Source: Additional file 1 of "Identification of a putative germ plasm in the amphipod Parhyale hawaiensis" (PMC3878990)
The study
The authors ask how germ cells are specified in this crustacean. They look at where germ line-associated transcripts lie in early embryos, film live embryos, and physically remove cytoplasm from one-cell embryos to see how development is affected.

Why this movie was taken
It is part of the basic description of a distinct region of cytoplasm at the cortex of the one-cell embryo, which the authors call the RNA-containing body (RCB). It is a single close-up view of the surface of a live embryo, filmed from just before and through the first mitotic division. No treatment is mentioned. There is no fluorescent marker: the grey-scale image comes from incident cold light, so brightness reflects how the surface and its contents scatter light. Embryos were kept at 25°C in sterile artificial seawater. The frame interval and scale are not given, and no clock or scale bar is visible in the frames supplied.

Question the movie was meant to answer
What happens to the appearance and position of this cytoplasmic region around the time of the first cell division?

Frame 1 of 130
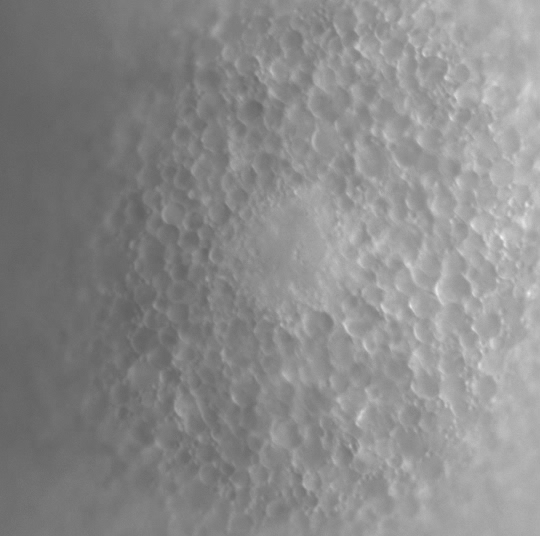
The one-cell Parhyale embryo is a large, yolky egg that, as known from other work, cleaves completely. By the eight-cell stage its cells have largely separate fates, with one small cell founding the germ line. Such early separation could rely on maternal material being inherited unequally, so the authors are asking whether the RCB, a cortical pool of cytoplasm and RNA, is such material. This movie can only follow the region's position and form through first mitosis. It cannot show RNA or reveal fate.

At this moment the zygote has not begun to cleave on the visible surface: its cortex is continuous, with no furrow. Rounded yolk globules of mixed sizes, with smaller granules between them, pack the cytoplasm just beneath the membrane. They are excluded from one smooth, finely textured patch several globules wide, which is most likely the RCB. Its border is irregular, grading into small granules and then full-sized globules, as expected for a membrane-free domain of cytoplasm, perhaps held in place by the cortical cytoskeleton. A yolk-free island around the nucleus could look similar, but no nucleus or spindle can be made out. Whether the patch holds together, spreads or is split by the furrow is what the next frames should tell.

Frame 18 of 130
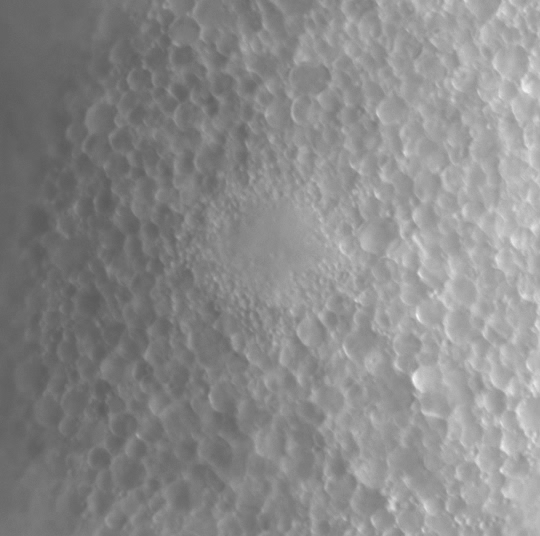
The RCB is holding together as a single domain while the cortex around it stretches. Globules on every side of it spread apart, neighbours separating by about 16% close to the RCB but only about 8% farther away, so the stretch is centred near the RCB. The smooth core does not widen in step: it stays about the same size. A collar of fine granules, already recognisable by midway, fills the widening ring between it and the large yolk globules, where at first there was only a narrow, blurred transition. Yolk is therefore moving away from the RCB while small granules gather, or are exposed, at its rim.

Outward cortical flow from the RCB could do this, and so could a bulge of the surface there; microtubule-based sorting of organelles might add to it, but none of these is visible directly. The whole field also drifts slightly toward the near edge of the egg. Focus improves over much of the egg in the first frames, so part of the collar's clarity may be optical. No furrow has appeared, so this reorganisation precedes any visible cleavage on this surface.

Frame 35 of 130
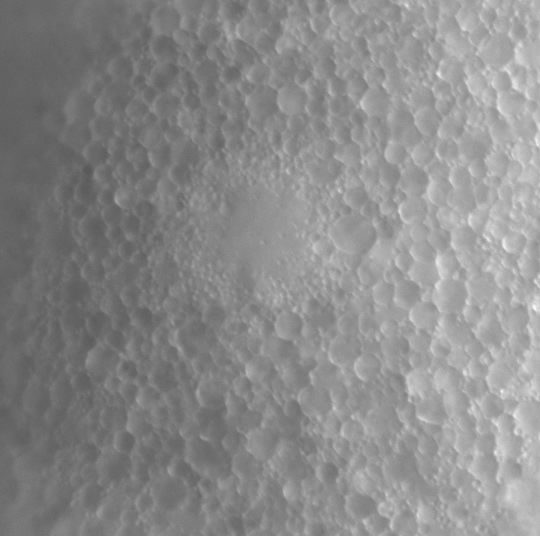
The RCB persists as one domain at the cortex, but its boundary is still being remodelled. Fine granules now form a broader, more speckled collar around the smooth core, and a few show against the core itself. The core does not shrink; if anything it is slightly larger and more evenly bounded than before. Granules lying just above or below the core could account for the specks, as could a few mixing into it.

The RCB and most surrounding globules shift together toward the near edge of the egg, probably because the embryo turns slightly or its surface moves as a sheet. The RCB is therefore not travelling far through its surroundings. The outward spreading of the yolk continues but slows to about 2 to 4%. One large globule beside the RCB moves a little closer, and a wedge of finer cytoplasm is exposed behind it, showing that the yolk can still rearrange locally. No furrow is visible, so mitosis may be under way inside, but cytokinesis has not reached this surface.

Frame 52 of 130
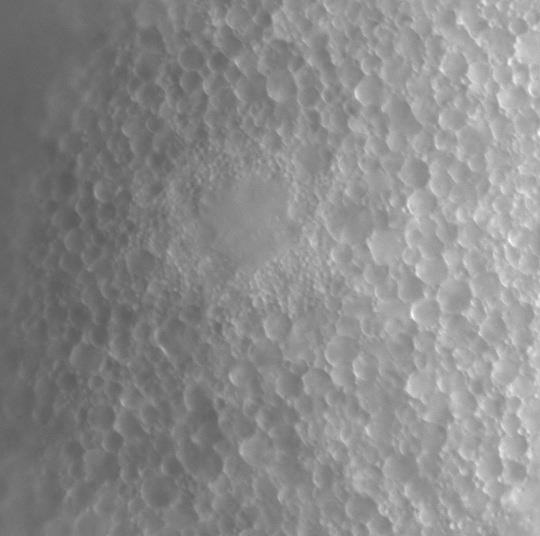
The cortex around the RCB stretches again, and the RCB stays whole within it. Over the first half of the interval, globules above the RCB move away from those below, and those on the near-edge side move toward that edge while those on the far side stay almost in place; the spread is again greatest close to the RCB, about 7%. The RCB and the yolk nearest it shift together toward the near edge, so the RCB is carried by the stretching cortex rather than crossing it. The stretch then slows.

The smooth core keeps roughly its size. A few specks over it vanish, and its border with the fine-granule collar becomes crisper, in one abrupt step just past midway, when focus changes across the whole field. A sharper separation of the RCB from its surroundings is therefore not established; the specks probably lay just above or below the core. The large globule beside the RCB dims at the same step but stays in place. Yolk exclusion could come from a dense, ribosome- or RNA-rich matrix or from cytoskeletal sorting, but this view cannot tell which. There is still no furrow on this surface.

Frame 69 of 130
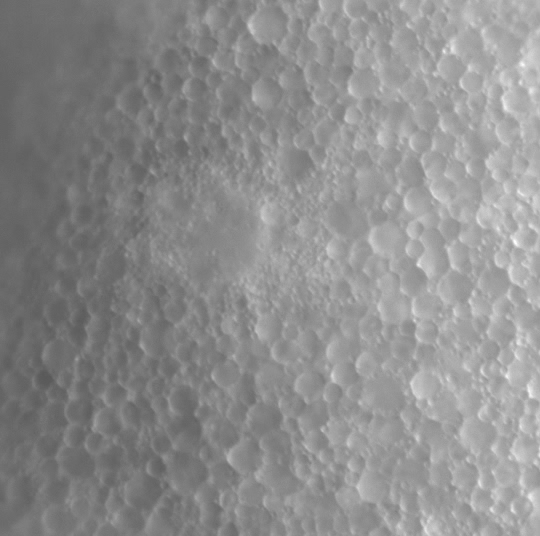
The RCB's core is starting to be lost as the cortex switches from stretching to contracting. Through most of the interval the core and the yolk above and below it move toward the near edge of the egg, while large globules on its far side stay almost in place. Close to the RCB the surface stretches by about 14% along that direction but only about 2% across it. The gap on the far side widens and fills with fine granules and small globules, so this is not just the whole embryo turning; the cortex is probably stretching locally or flowing slowly, with the RCB carried along.

In the last few frames the movement reverses: yolk on all sides closes in on the RCB, by about 7% nearby and less farther away. Over the same frames the smooth core shrinks to about half its area, as granules and small smooth bodies invade or cover it from the side nearer the egg's edge, while a mid-sized globule abuts its far rim. Cortical actomyosin contracting before cleavage could draw yolk inward over the core or push the core deeper; globules at slightly different depths could exaggerate the mixing. No furrow has reached this surface.

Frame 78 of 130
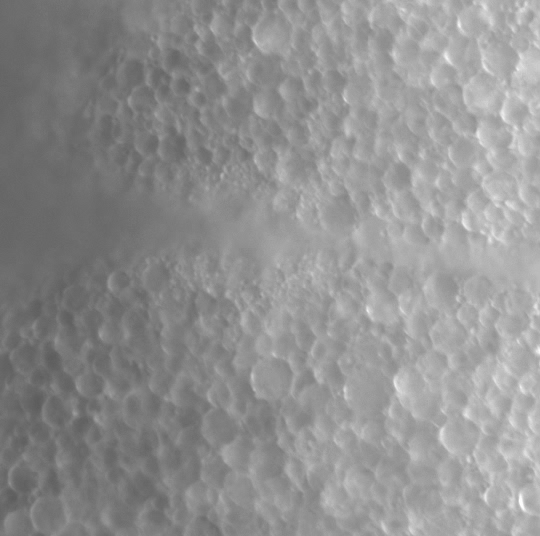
The zygote has begun its first visible cytokinesis, and the furrow cuts through the RCB region. Before any cleft shows, the last of the RCB's smooth core is replaced by a granular patch in a single step. At that step globules all around also jump inward, toward the patch, by about a third of a globule, and the focus changes, so some time was probably skipped and the loss itself was not filmed. It continues a contraction and core shrinkage already under way, and in another embryo of this study (Additional file 2) the core likewise shrinks as the surrounding yolk converges, before the first furrow. The core may be sinking, dispersing or being covered by fine granules.

Yolk near the egg's edge is then swept inward by about a globule's width, the cortex indents there, and the furrow advances quickly through the granular patch and across the visible surface. The cleft is blurred because its floor lies below focus. In other animal cells an actomyosin ring drives such ingression, and probably does here.

Fine granules like those of the RCB's collar now line both lips of the furrow, so surrounding cytoplasm appears to be shared between the two forming cells. The core itself cannot be identified.

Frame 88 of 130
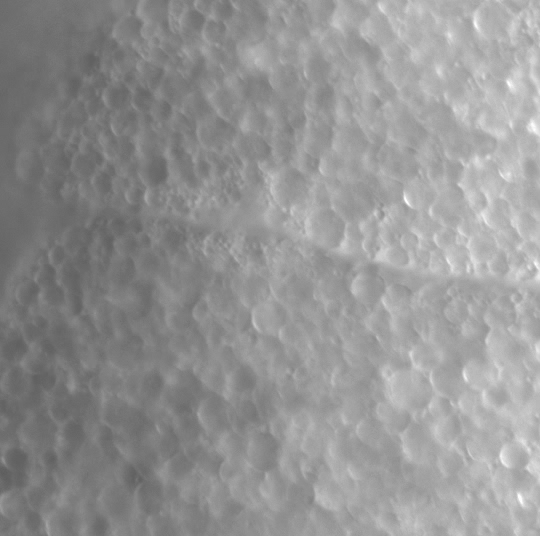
The two forming blastomeres are closing the gap between them, turning a broad cleft into a narrow, continuous boundary, while the yolk of both cells moves toward the division plane by up to about half a globule. Most of the narrowing appears in one early step, when globules jump and the focus changes across the field, so its speed cannot be judged. The facing surfaces then fit together more gradually, with yolk still converging, which shows that the closure is not only a matter of focus. In other cleaving embryos, daughter cells that round up during cytokinesis relax afterward and press together through lower cortical tension and adhesion. That is probably happening here; cortical flow toward the furrow, described in other dividing cells (PMC7546906), could also carry the yolk. This surface view cannot show whether the cells have fully separated inside.

Fine granules stay concentrated on both lips, strengthening the view that the RCB's surrounding cytoplasm is shared by both cells. A small smooth area remains between them on the upper lip, where the cleft is slowest to narrow. It could be remaining RCB core or simply membrane sloping below focus, so neither equal nor unequal inheritance of the core can be claimed yet.

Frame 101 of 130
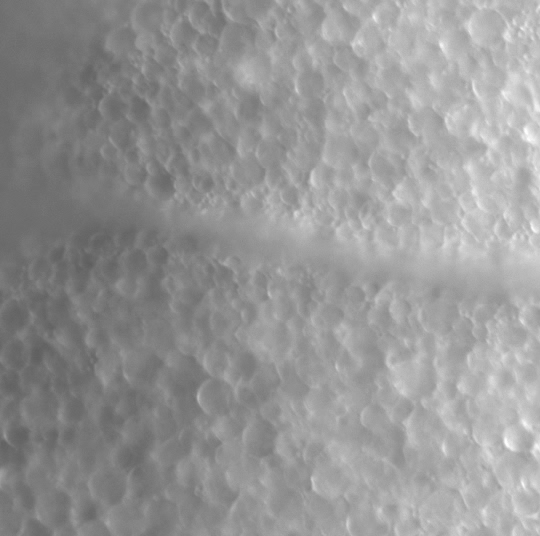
The two blastomeres are rounding up again, so their facing surfaces peel back and the narrow boundary reopens into a broad, blurred cleft. It widens steadily until late in the interval, then levels off, becoming about as wide as a large globule along its middle and far stretches and less so beside the egg's near edge. The tight fit I described last time was therefore temporary.

Yolk in both cells keeps moving toward the cleft even as it widens, by about half to one globule's width, and globules that sat on the lips disappear. The cortex is probably rolling over each lip and carrying its contents below focus. Renewed actomyosin tension could drive this, either as part of late cytokinesis or in preparation for the next division, though nothing here tells them apart.

Most of the fine granules have gone from the lips, leaving small clusters, and the smooth area on the upper lip has merged with the sloping cleft wall. That favours membrane over exposed RCB core. RCB material may now lie inside the cleft, so its inheritance remains unresolved.

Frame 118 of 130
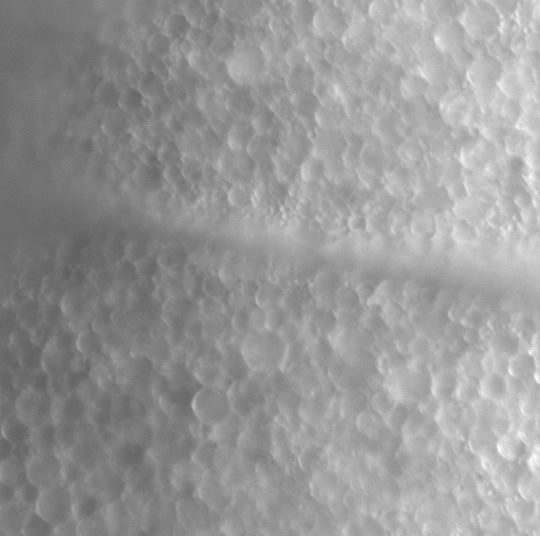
The reopened cleft between the two blastomeres has stopped widening, and its middle stretch narrows a little, while the yolk beside it reverses direction. For roughly the first half of the interval the yolk barely moves relative to the division plane. Globules in both cells then move away from it, by about a third of a globule's width, those near the lower lip somewhat farther than most deeper in that cell. Because the two cells' yolk moves in opposite directions, simple drift of the embryo cannot explain it.

Small globules also appear along the upper lip late in the interval. The cortex that had rolled over the lips is probably unrolling, carrying contents back into view. Falling actomyosin tension could allow this, but so could internal yolk flow or bulging of the cells; no nuclei or spindles are visible to show the cell-cycle stage.

Small clusters of fine granules persist on both lips, and the lower one moves back with its neighbouring yolk, so it probably lies in that cell's cytoplasm rather than loose in the cleft. No smooth core re-forms on either side, leaving inheritance of the RCB unresolved.

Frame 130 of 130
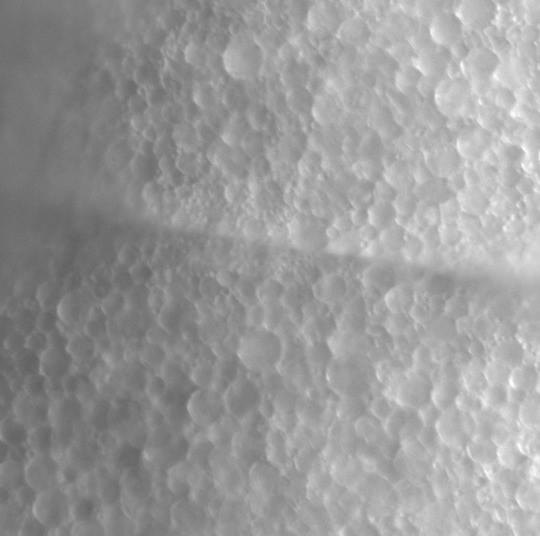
The two blastomeres are pressing together again, so the broad cleft narrows to a thin boundary along its middle stretch, while staying wider and blurred toward both ends. The closure is gradual, clearest around mid-interval, and slows toward the end. Globules in both cells keep moving slightly away from the division plane during the first half, then nearly stop as the closure slows, even as new globules and granules appear at the upper cell's lip. This supports the unrolling I proposed last time: the facing surfaces are probably relaxing and flattening together, with lower cortical tension and perhaps adhesion, rather than whole cells being pushed together. A small focus change may sharpen the lips.

Fine granules return on both lips, mainly along the stretch where the furrow cut through the RCB region. Those that vanished earlier were therefore probably hidden in the cleft, not dispersed. No smooth core returns and no second furrow is visible. The RCB thus stayed a coherent domain until shortly before cleavage, when its smooth core shrank and disappeared before any cleft; how its contents were inherited remains unresolved.

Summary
The one-cell Parhyale embryo keeps a yolk-poor domain, most likely the RCB, at a cortex otherwise packed with yolk globules. How it excludes yolk is not visible; a dense RNA-rich matrix or cytoskeletal sorting are guesses. With no frame interval given, times are frame numbers.

From frame 1 to about 64, the RCB stays one domain while the cortex around it stretches, most strongly close to the RCB. Its smooth core keeps its size or grows slightly, and a broad collar of fine granules opens between it and the large globules, partly clarified by focus. Core and nearby yolk drift together toward the egg's near edge. From about 65 the surface movement reverses: yolk converges on the RCB, and by 69 the core has lost about half its smooth area.

The core is gone at frame 70, after a jump in the recording. The first furrow then ingresses through the region (about 74 to 78), leaving fine granules on both lips. The two blastomeres press together by 88, reopen the cleft by 101, and close it again along its middle stretch by 130, probably through changing cortical tension.

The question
The movie answers this partly. Before cleavage, the answer is fairly clear: the RCB remains a single cortical domain with a core of roughly constant size and a widening granular border, shifting with its surroundings rather than through them (frames 1 to 64). Just before cleavage, its core shrinks (65 to 69) and disappears before any cleft, and the furrow passes through its position (74 to 78). The final loss falls in a recording jump with a focus change, but the shrinkage came before it, and another embryo of the study (Additional file 2) also loses its core before its first furrow. Fine granules border both blastomeres at 78 and 130, so the surrounding cytoplasm appears to be shared here. Where the core goes is not answered: it could be split, drawn into the cleft, dispersed or covered. The authors' caption to Additional file 2 says that in a small number of embryos the RCB lies off-centre along the long axis and stays near the cortex after the first division, so loss of a smooth core need not mean loss of the RCB. RNA inheritance and germ line fate cannot be judged.

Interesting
1. The cortex around the RCB stretches, then contracts, and the core is lost during the contraction (1 to 64, then 65 to 73). Additional file 2 shows the same order before its first furrow. A contractile change before cytokinesis could bury or disperse the core, though bulging of the surface could mimic part of the stretch. I am confident of the movements, less so of the link. Imaging myosin and labelled RNA in depth, with acute myosin inhibition before cleavage, would test it.

2. The furrow runs through the RCB's site (74 to 78). The RCB's position and the division plane might be linked, but not strictly: in Additional file 2 the first furrow passes beside the granular patch, leaving most of it with one cell. Confidence is low from two embryos. Labelling RNA, membrane and spindle in many embryos, and displacing the RCB or spindle, would help decide.

3. The blastomeres close, reopen and partly reclose their cleft (88, 101, 130), with yolk moving toward the division plane from 80 to about 101 and away from it after about 110. This could reflect cell-cycle-linked cortical tension. I am confident of the movement, although focus steps at 80 and 84 exaggerate the first closure, and less so of the mechanism. Imaging myosin and nuclei together, with acute myosin inhibition after cleavage, would test it.

